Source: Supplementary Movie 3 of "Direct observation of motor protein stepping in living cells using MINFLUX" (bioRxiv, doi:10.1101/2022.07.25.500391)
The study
The authors use MINFLUX, which locates a single fluorophore by scanning a donut-shaped laser beam around it, to track the motor protein kinesin-1 on microtubules in fixed and living cells.

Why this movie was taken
It is part of the fixed-cell (motor-PAINT) work. U2OS cells were permeabilised and gently fixed to preserve microtubules, then purified fruit fly kinesin-1 (DmKHC 1-431, SNAP-tagged at the C-terminal end and labelled with the dye JF646) was added. ATP was lowered (10 µM in the matching figure) to slow the motors. The movie is a plot of one 2D track, not a camera image; neither cell nor microtubule is drawn. Grey lines are the raw localisations and black is a running mean (20 ms in the matching figure). The red dot is not explained; it probably marks the current position. One panel; the printed clock is in ms, 80 to 9460 in the first and last usable frames. Scale bar 10 nm.

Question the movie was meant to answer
How does the position of a single labelled kinesin change over time at low ATP?

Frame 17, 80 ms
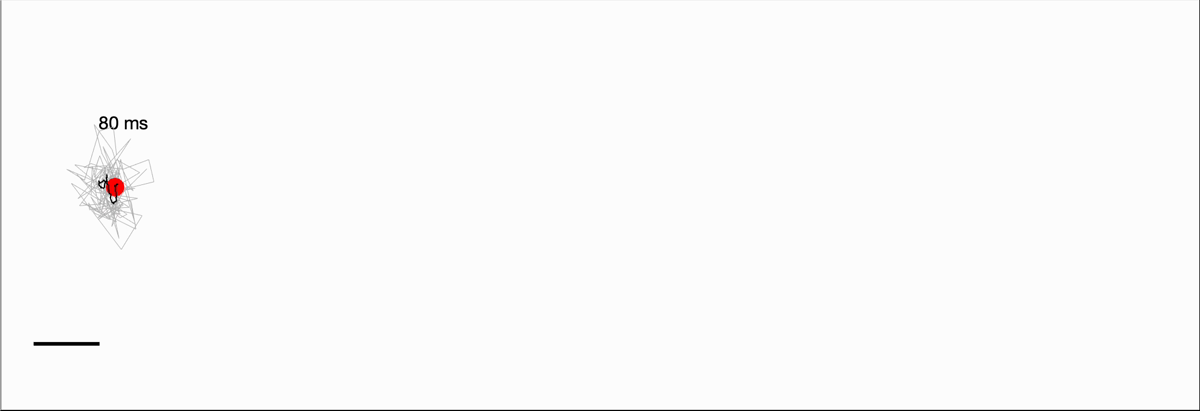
A single kinesin-1 dimer is probably sitting on a microtubule between steps, waiting for ATP. Its two motor heads take turns gripping tubulin and are joined through neck linkers to a coiled-coil stalk, here cut at residue 431, with the JF646 dye on the SNAP tag at the stalk end. From other work, ATP binds while only one head is attached (PMC11136979); it docks that head's neck linker and carries the partner to the next site, about 16 nm ahead of where it last bound, so the stalk advances about 8 nm toward the plus end for each ATP hydrolysed. The lattice comes from a permeabilised, gently fixed U2OS cell, so the motor's fuel is set by the added buffer. With ATP scarce, finding a nucleotide should dominate the cycle, stretching each pause enough for the dye's position to reveal separate steps.

In the first 80 ms the motor has made no clear net advance: the raw localisations scatter over roughly 15-20 nm, while their running mean wanders only a few nanometres. A freely diffusing protein would have travelled far beyond this in that time, so the motor is held, presumably by one or both heads. The scatter probably combines localisation error with swivelling of the stalk and tag. One pause cannot yet distinguish a waiting motor from a stuck one, nor show the track's direction.

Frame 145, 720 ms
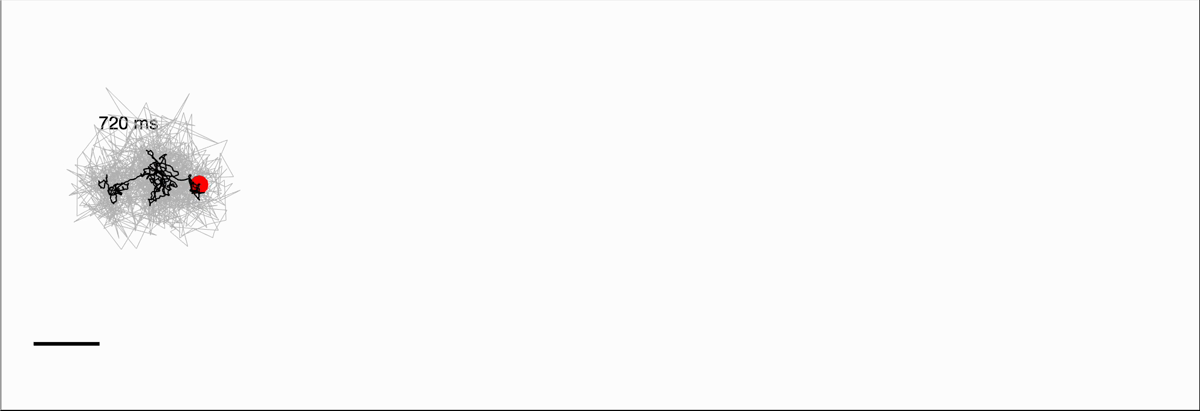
The kinesin has now stepped, probably twice, so it is an active motor rather than a stuck one. Its dye held near the starting point for about 180 ms, had moved forward by 200 ms, held again until 600 ms, and had advanced the same way by 620 ms, where it stays at 720 ms. The advances are about 7 and 6 nm. Both are far from a head's 16 nm and, given a scatter of a nanometre or so within each pause, most simply fit the 8 nm expected of the stalk, although the second alone could not exclude a shorter substep. Each crossing takes about 20 ms or less, which argues against steady drift and fits long waits for ATP, then rapid neck-linker docking and head transfer. The direction is presumably toward the plus end.

During the second pause the dye wanders several nanometres, mostly across the path, and returns, so I see no backward step. The stalk may be swivelling more freely with only one head bound, the state in which ATP binds in other work (PMC11136979), but localisation noise could contribute.

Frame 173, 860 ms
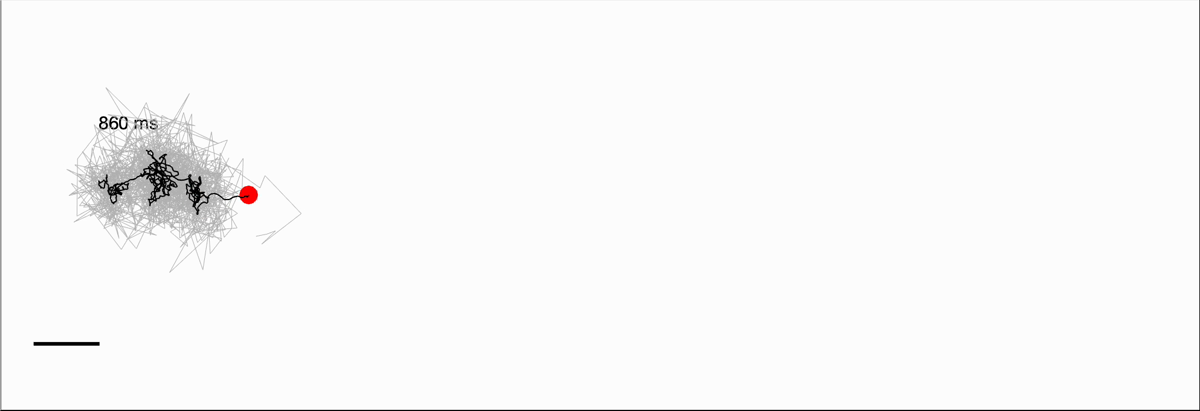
The kinesin has probably taken a third forward step, ending a wait of at least about 200 ms at its previous site. Until late in this interval its dye kept returning to that site, wandering mostly across the path as in the second pause. The running mean then left in the established direction, and it now lies roughly 8 nm beyond the middle of that dwell, with no comparable pause between. This fits ATP finally binding and a quick head transfer moving the stalk by one tubulin repeat.

The landing is not yet settled. Only a handful of raw localisations lie ahead, some about 12-16 nm past the old dwell, and the averaging may still blend old and new positions. A longer advance, such as two steps in quick succession, therefore remains possible, as does a brief swing of the stalk. A new cluster would show that the motor has rebound and is waiting again.

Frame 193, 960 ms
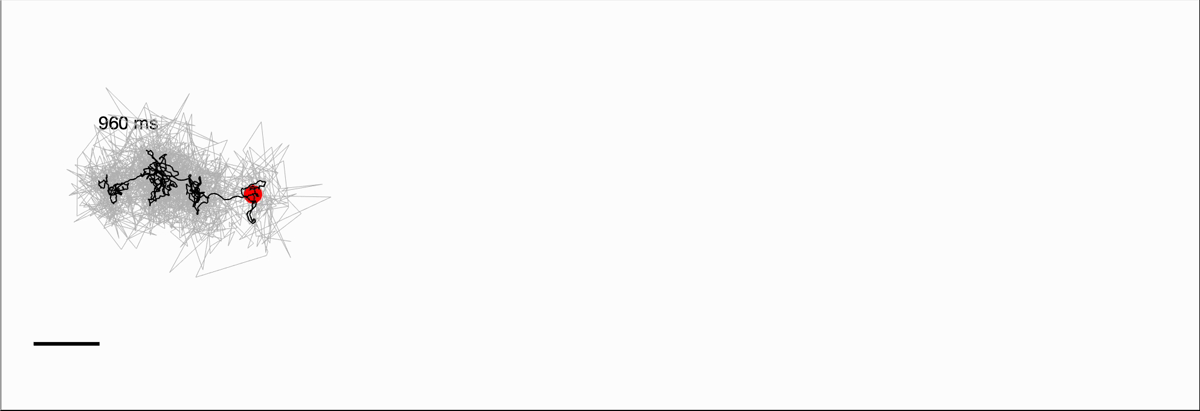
The kinesin has completed its third forward step and is waiting again, presumably for the next ATP. Its dye has stayed at the new site for about 100 ms, and the raw localisations are building a fourth cluster roughly 8 nm beyond the previous one, with no return to the old site. A settled position at this distance favours one tubulin repeat over two quick steps and argues against a brief swing of the stalk. The far-forward localisations that left the landing uncertain now look like scatter around this site.

While held, the dye drifts several nanometres to one side of the path by 940 ms, then comes back by 960 ms, with little net progress. That size is close to the spacing between neighbouring protofilaments, but the quick return makes a sidestep unlikely. Stalk and tag swivelling about bound heads, plus localisation noise, is the simpler reading; whether one or two heads are bound cannot be told from this tag.

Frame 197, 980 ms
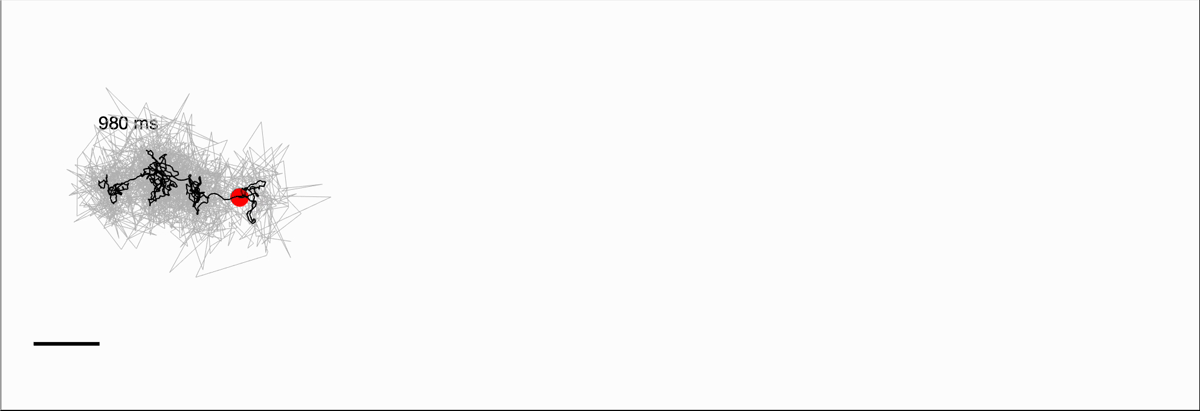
The kinesin is still waiting at its fourth site, with no sign of a further step. Over these 20 ms its dye moved back along the path by only about 2 nm, to the rear edge of the current cluster. It remains roughly 6-7 nm ahead of the middle of the previous dwell, so this is far short of an 8 nm backward step and no larger than the wander seen in earlier pauses. Backward steps are also rare for unloaded kinesin-1 in other work, and nothing obvious pulls on this motor.

The dye is probably still swivelling with the stalk about bound heads, with localisation noise added. Because the running mean blends about 20 ms of positions, the very start of a larger move cannot be excluded; a genuine backstep would have to settle in the old cluster. Now about 120 ms long, the pause is unremarkable beside the earlier ones, as expected if ATP arrives at random.

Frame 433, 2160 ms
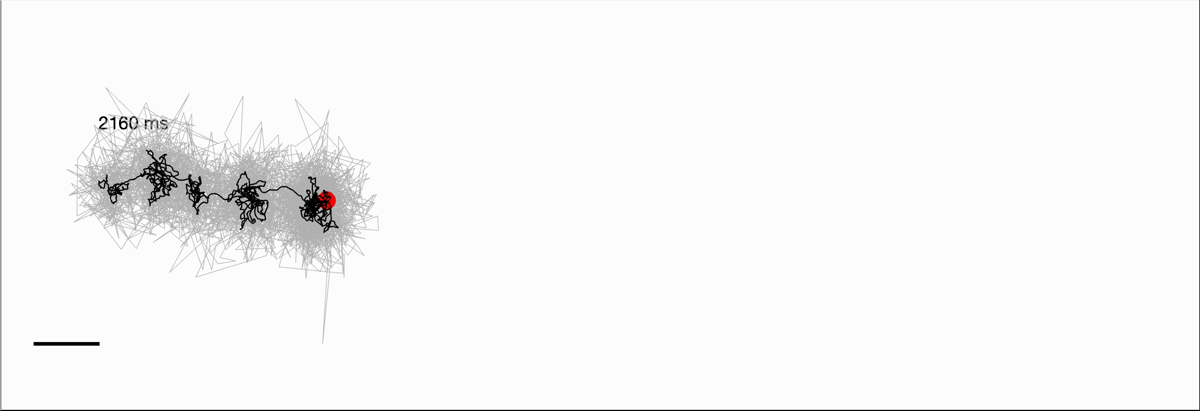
The kinesin has taken a fourth forward step and then waited through its longest pause so far. It held its fourth site beyond 1180 ms, so the small retreat at 980 ms was indeed wander. By 1380 ms its dye had just reached a new site, after roughly 500 ms at the old one. This advance looks nearer 9-10 nm by eye, but the four together average about 7.5-8 nm, consistent with one tubulin repeat each and the scatter of the stalk tag.

The motor has now stayed at its fifth site for about 800 ms. Random ATP arrival naturally mixes short and long waits, so one long pause need not mean the motor is failing, though a temporary block on the lattice is possible. From about 1960 ms the dye is often 2-4 nm ahead of the dense cluster. That may be stalk swivelling or, more speculatively, a head-unbinding substep; without a separate cluster, I would not count a step.

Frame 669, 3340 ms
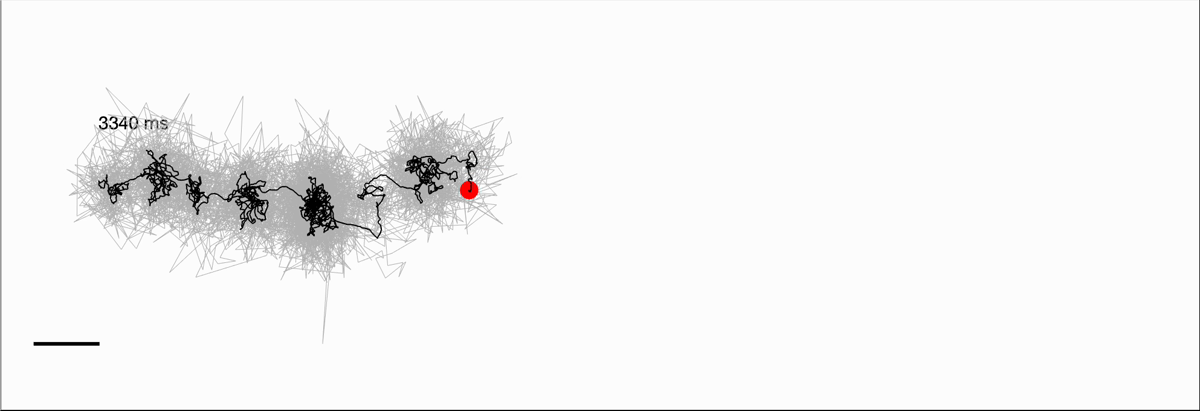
The kinesin has stepped twice more, and probably a third time. It finally left its fifth site around 2540 ms, after a wait of about 1.2 s. Because its dye had drifted back across that cluster by 2360 ms, the earlier forward lean now looks like swivelling rather than a substep. It held the sixth site for only about 120 ms, reached the seventh around 2700 ms and stayed there until about 3240 ms. Each of these two advances is about 8 nm, and such unequal waits fit random ATP arrival.

At the brief sixth stop the dye swung roughly 7 nm across the path, and the seventh cluster lies about 5 nm to one side of the fifth. The motor may have switched protofilament, perhaps around an obstacle that caused the long pause, but a reoriented stalk or curved microtubule could look the same.

For about 80 ms the dye has now been about 7 nm beyond the seventh site. An earlier forward excursion, of one 20 ms sample, returned, so this longer stay is probably a landing, but it still needs a settled cluster.

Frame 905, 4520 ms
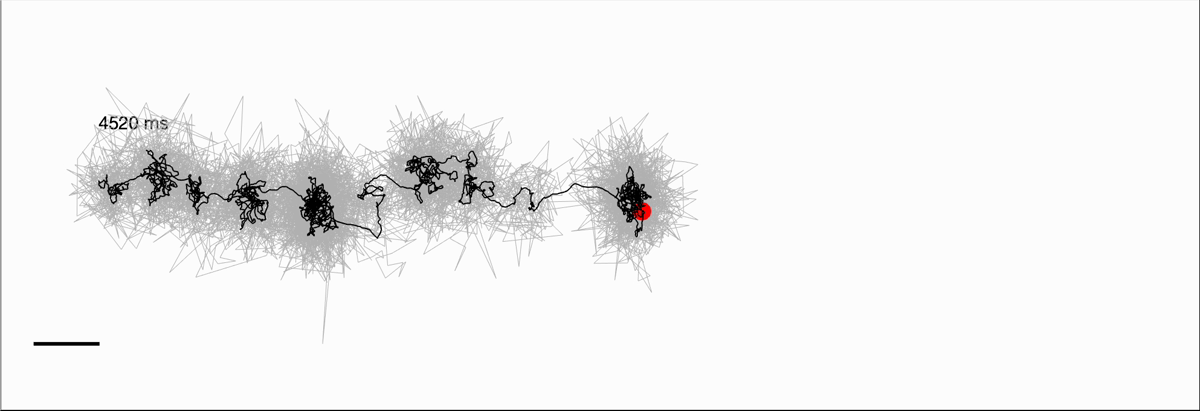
The kinesin has bound its eighth site, stepped to a ninth, then crossed about 16 nm to where it now waits. The eighth landing is confirmed: its dye built a small cluster there before moving on around 3540 ms. It held the ninth site for under 200 ms and had reached the new one by 3740 ms.

Because the tag is on the stalk, 16 nm most simply means two steps, with ATP binding twice in quick succession and the middle stop too brief to form a cluster. Counted so, ten steps cover about 79 nm, close to one tubulin repeat each. A brief detachment and rebinding, or missed localisations, could also bridge the gap.

The motor has since waited about 800 ms. A 2-3 nm retreat at 4120 ms reversed, so it was probably stalk swivelling. The dye is also back near its original line, which weakens the idea of a lasting protofilament switch, though a later sidestep back remains possible.

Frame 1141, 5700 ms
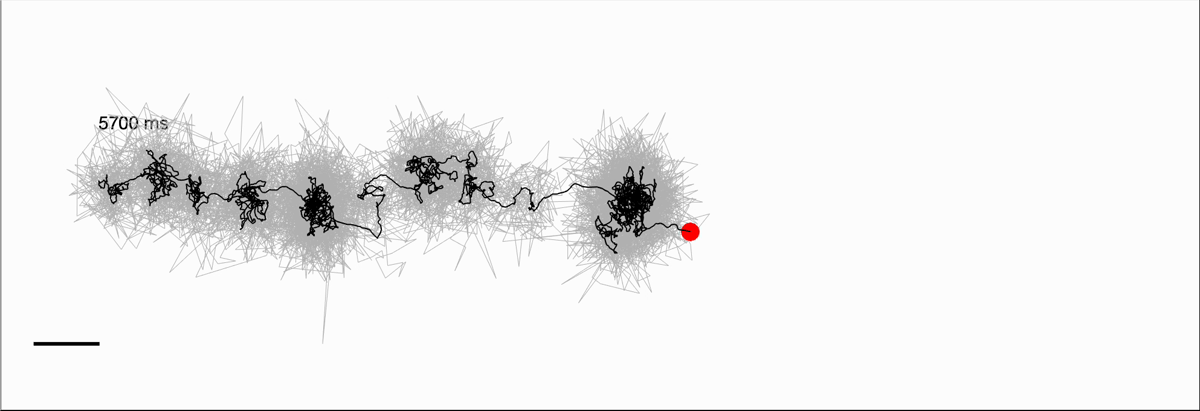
The kinesin has finally left its long-held site and is probably completing an eleventh step. It waited there for about 2.0 s, the longest pause yet, until its dye moved off between 5680 and 5700 ms to about 9 nm beyond the middle of the cluster. Chance could still produce such a wait when ATP is scarce, but an obstacle or a temporarily inhibited head is also possible. Renewed movement shows that the motor had not stalled permanently.

During the wait the dye did not keep one position. Around 4760-5120 ms it lingered roughly 3 nm behind the main cluster and up to about 5 nm to one side; from about 5220 ms it leaned some 2 nm ahead. Neither shift is long enough for an 8 nm step, and both came on gradually rather than as jumps. The stalk may have taken other orientations, perhaps while one head was unbound; a reversible sidestep or slight drift of the sample is also possible.

The dye now lies off to that same side, with few localisations ahead, so a new cluster is needed to confirm the landing.

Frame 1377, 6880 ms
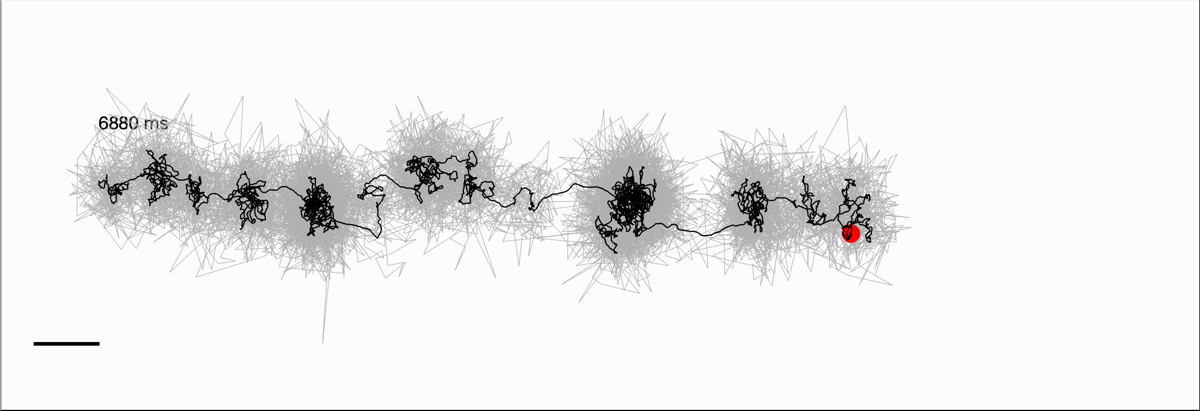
The kinesin is walking steadily again, having advanced about 34 nm from its long-held site. The landing suspected at 5700 ms, about 9 nm ahead, left no cluster: by 5720-5740 ms the dye was already some 18-19 nm beyond the middle of the old site, where it settled. Two steps in quick succession are the simplest reading, with the position at 5700 ms a very brief middle stop or a running mean caught mid-transition.

The motor waited there until about 6280 ms, then advanced about 9 nm by 6340 ms and another 6-7 nm by 6540 ms, where it remains. Partway through the first of these its dye hesitated for about 40 ms some 5 nm ahead of the old site, which could be a stalk substep with one head still unbound, but is too short to separate from averaging. Counted so, fourteen steps cover about 114 nm, again one tubulin repeat each. Four steps in under 0.9 s mean the 2 s wait left no lasting defect, whether it was chance, a passing obstacle or an inhibited head.

The dye also returned near its original line, which weakens a sidestep at 5700 ms. At the last two stops it swings roughly 6-9 nm across the path with little net progress, probably stalk swivelling plus noise.

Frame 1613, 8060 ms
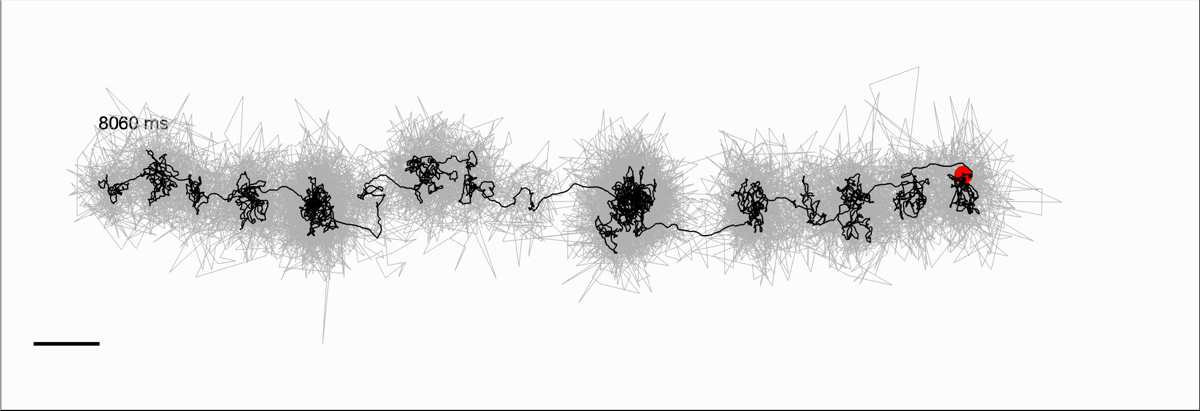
The kinesin has kept walking, completing its fifteenth and sixteenth steps, and is waiting again. It held its earlier site until about 7180 ms, reached the next by about 7220 ms, held that until 7580 ms, and had moved on by 7600 ms. Both landings built settled clusters, roughly 8-9 nm and 8 nm ahead, so each is most simply one ATP and one tubulin repeat. Counted so, sixteen steps cover about 130 nm, and recovery from the 2 s wait has lasted. Waits of a few hundred milliseconds still fit random ATP arrival.

Around both steps the dye left and arrived toward the same side of the path, then wandered back across it. That might reflect a preferred stalk orientation during head transfer, but the exit from the long-held site was on the opposite side, so I would not infer a rule. At 8060 ms the dye has swung to that side again without advancing, probably by stalk swivelling plus noise, after about 460 ms here.

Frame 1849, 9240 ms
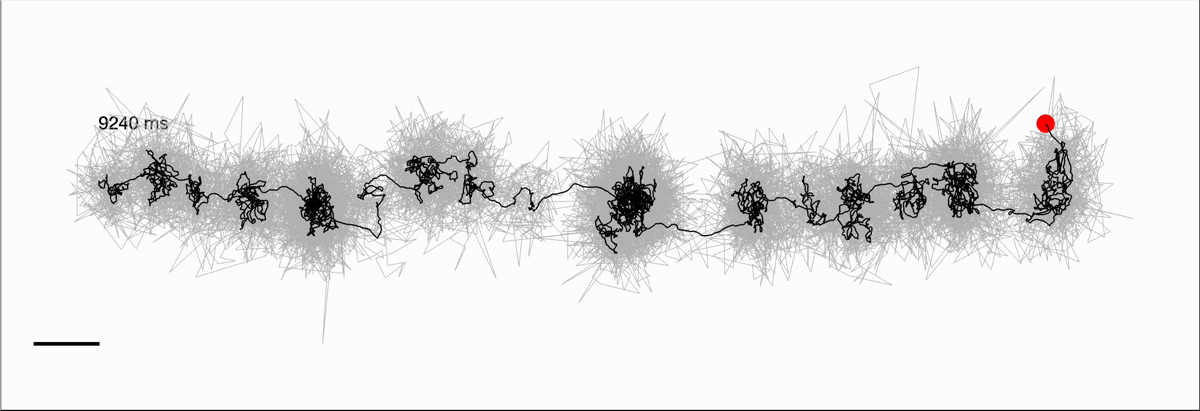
The kinesin has left its sixteenth site after waiting about 960 ms and now holds a new one about 14 nm ahead. Its dye crossed between 8560 and 8600 ms, wavering briefly midway, so the motor most simply took two steps with a very short middle stop. Over the last 0.4 s before leaving, the dye had sagged about 2 nm back within its cluster, so the advance is nearer 16 nm from where it started, which brings it into line with two repeats. Counting two gives eighteen steps over roughly 144 nm, about one tubulin repeat each. A single long jump or brief rebinding is less likely.

The motor has since made no clear forward progress for about 640 ms. Instead its dye wanders unusually far across the path, about 12 nm from edge to edge of the track, with one sideways excursion that partly returned by 9040 ms. At 9240 ms it lies roughly 10 nm to that side of the cluster's middle. This may be a large stalk swing, a sidestep to another protofilament or the start of detachment; only a settled cluster or loss of the track would help separate these.

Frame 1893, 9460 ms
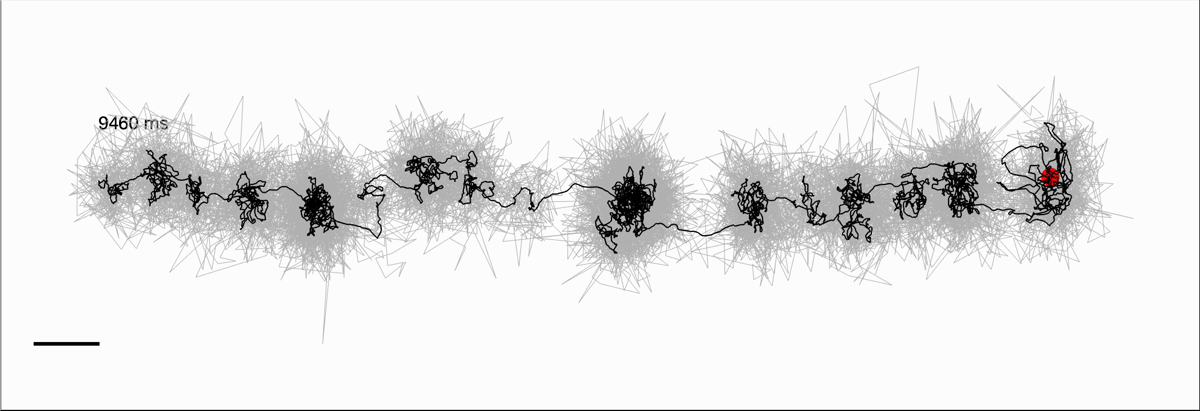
The kinesin is still held at its last site, about 860 ms after arriving, but its dye is now moving more loosely than in any earlier pause, both along and across the path. The sideways excursion at 9240 ms had largely reversed by 9300 ms, which argues against a lasting sidestep. The dye then swung about 8 nm back along the path by 9320 ms and returned toward the cluster by 9340 ms. A backward swing of about 7 nm came and went between 9420 and 9460 ms.

Each swing is close to one tubulin repeat, so brief backsteps are possible, but neither built a cluster. More probably the stalk is swinging widely, perhaps with one head unbound or weakly attached, or the localisations have become less precise. The dye ends near the cluster's middle, so I see no detachment; whether unbinding or bleaching follows is unknown.

Overall, about eighteen steps covered roughly 144 nm in 9.4 s, near 15 nm/s. Waits averaging about half a second dominate the motion. Scarce ATP should lengthen waits, but this motor is slow even so: another low-ATP track from the same study averages about 64 nm/s, and kinesin-1 on fixed neuronal microtubules moved at about 230 nm/s at 50 µM ATP (PMC11136979), which scaled in proportion gives about 46 nm/s at 10 µM. Something else, perhaps obstacles, bound ADP or a less active motor, may lengthen some waits.

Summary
Kinesin-1 walks by alternating two heads on tubulin. From other work, ATP binds while one head is attached (PMC11136979), docks that head's neck linker and carries the partner to a site about 16 nm ahead of its last one, advancing the stalk about 8 nm. Here the dye reports the stalk end of one motor on a preserved microtubule with little ATP.

The motor held its first site for about 180 ms, then made three steps by 860 ms. It waited about 1.2 s at its fifth site, leaving around 2540 ms, and went on through short stops to a site reached by 3660 ms. There it paused about 2.0 s before advancing about 18 nm at 5680-5740 ms, probably two steps. Regular walking resumed, and a final advance of 14-16 nm at 8560-8600 ms led to a looser hold lasting to 9460 ms.

By my count, about eighteen forward steps, three pairs inferred, covered roughly 144 nm, or 8.0 nm each. Long waits and quick advances fit a cycle limited by ATP arrival, but do not prove it.

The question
The motor's position changes as a staircase: it dwells within a few nanometres, then advances within about 20-60 ms in one direction, usually by about 8 nm (single steps 6-10 nm). I see no settled backstep. Settled dwells range from about 0.1 to 2.0 s. The movie answers this clearly for one molecule: the 960 ms frame shows the first four clusters, 3340 and 6880 ms show unequal dwells and a double-length gap, and 9460 ms shows the whole path. It answers only partly why. There is no other ATP level for comparison, and at 15 nm/s this motor is about four times slower than the other low-ATP track from the study (about 64 nm/s), so ATP supply may not set every wait. The dwells do scatter as much as random arrival predicts (spread about equal to their mean), and a 2 s wait among them is not improbable. Averaging blurs fast transitions, and the stalk tag cannot show each head's 16 nm movement or which head is bound.

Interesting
First, three advances span about 14-19 nm (3620-3660, 5680-5740 and 8560-8600 ms). Two fast steps are the simplest reading, and the last two show a hint of a middle position. With random waits averaging half a second, however, only about one stop shorter than 20-40 ms is expected in this run, so three is on the high side (a chance of roughly 3-14%). Brief rebinding or a short loss of localisations is possible, especially for the first. Finer time resolution and dwell-time distributions from many motors would test this.

Second, the dye often wanders more across the path than along it, and the seventh cluster sits about 5 nm to one side of the fifth. Yet successive sites do not alternate sideways, whereas parts of the other low-ATP track zigzag by about 4-5 nm at nearly every step. The dye's side-to-side asymmetry between steps is therefore not visible here, perhaps because the motor or stalk is seen from another angle. Stalk swivelling is my moderately confident reading of the wandering; protofilament switching is possible. Motors locked by AMP-PNP, three-dimensional tracking and a head-attached dye could separate these from localisation error.

Third, the last hold is the loosest of all, with backward swings of 7-8 nm that reverse within tens of milliseconds. One head may be weakly attached before release, but my confidence is low because precision may have fallen. Aligning many tracks on their ends, with photon counts checked, would help.

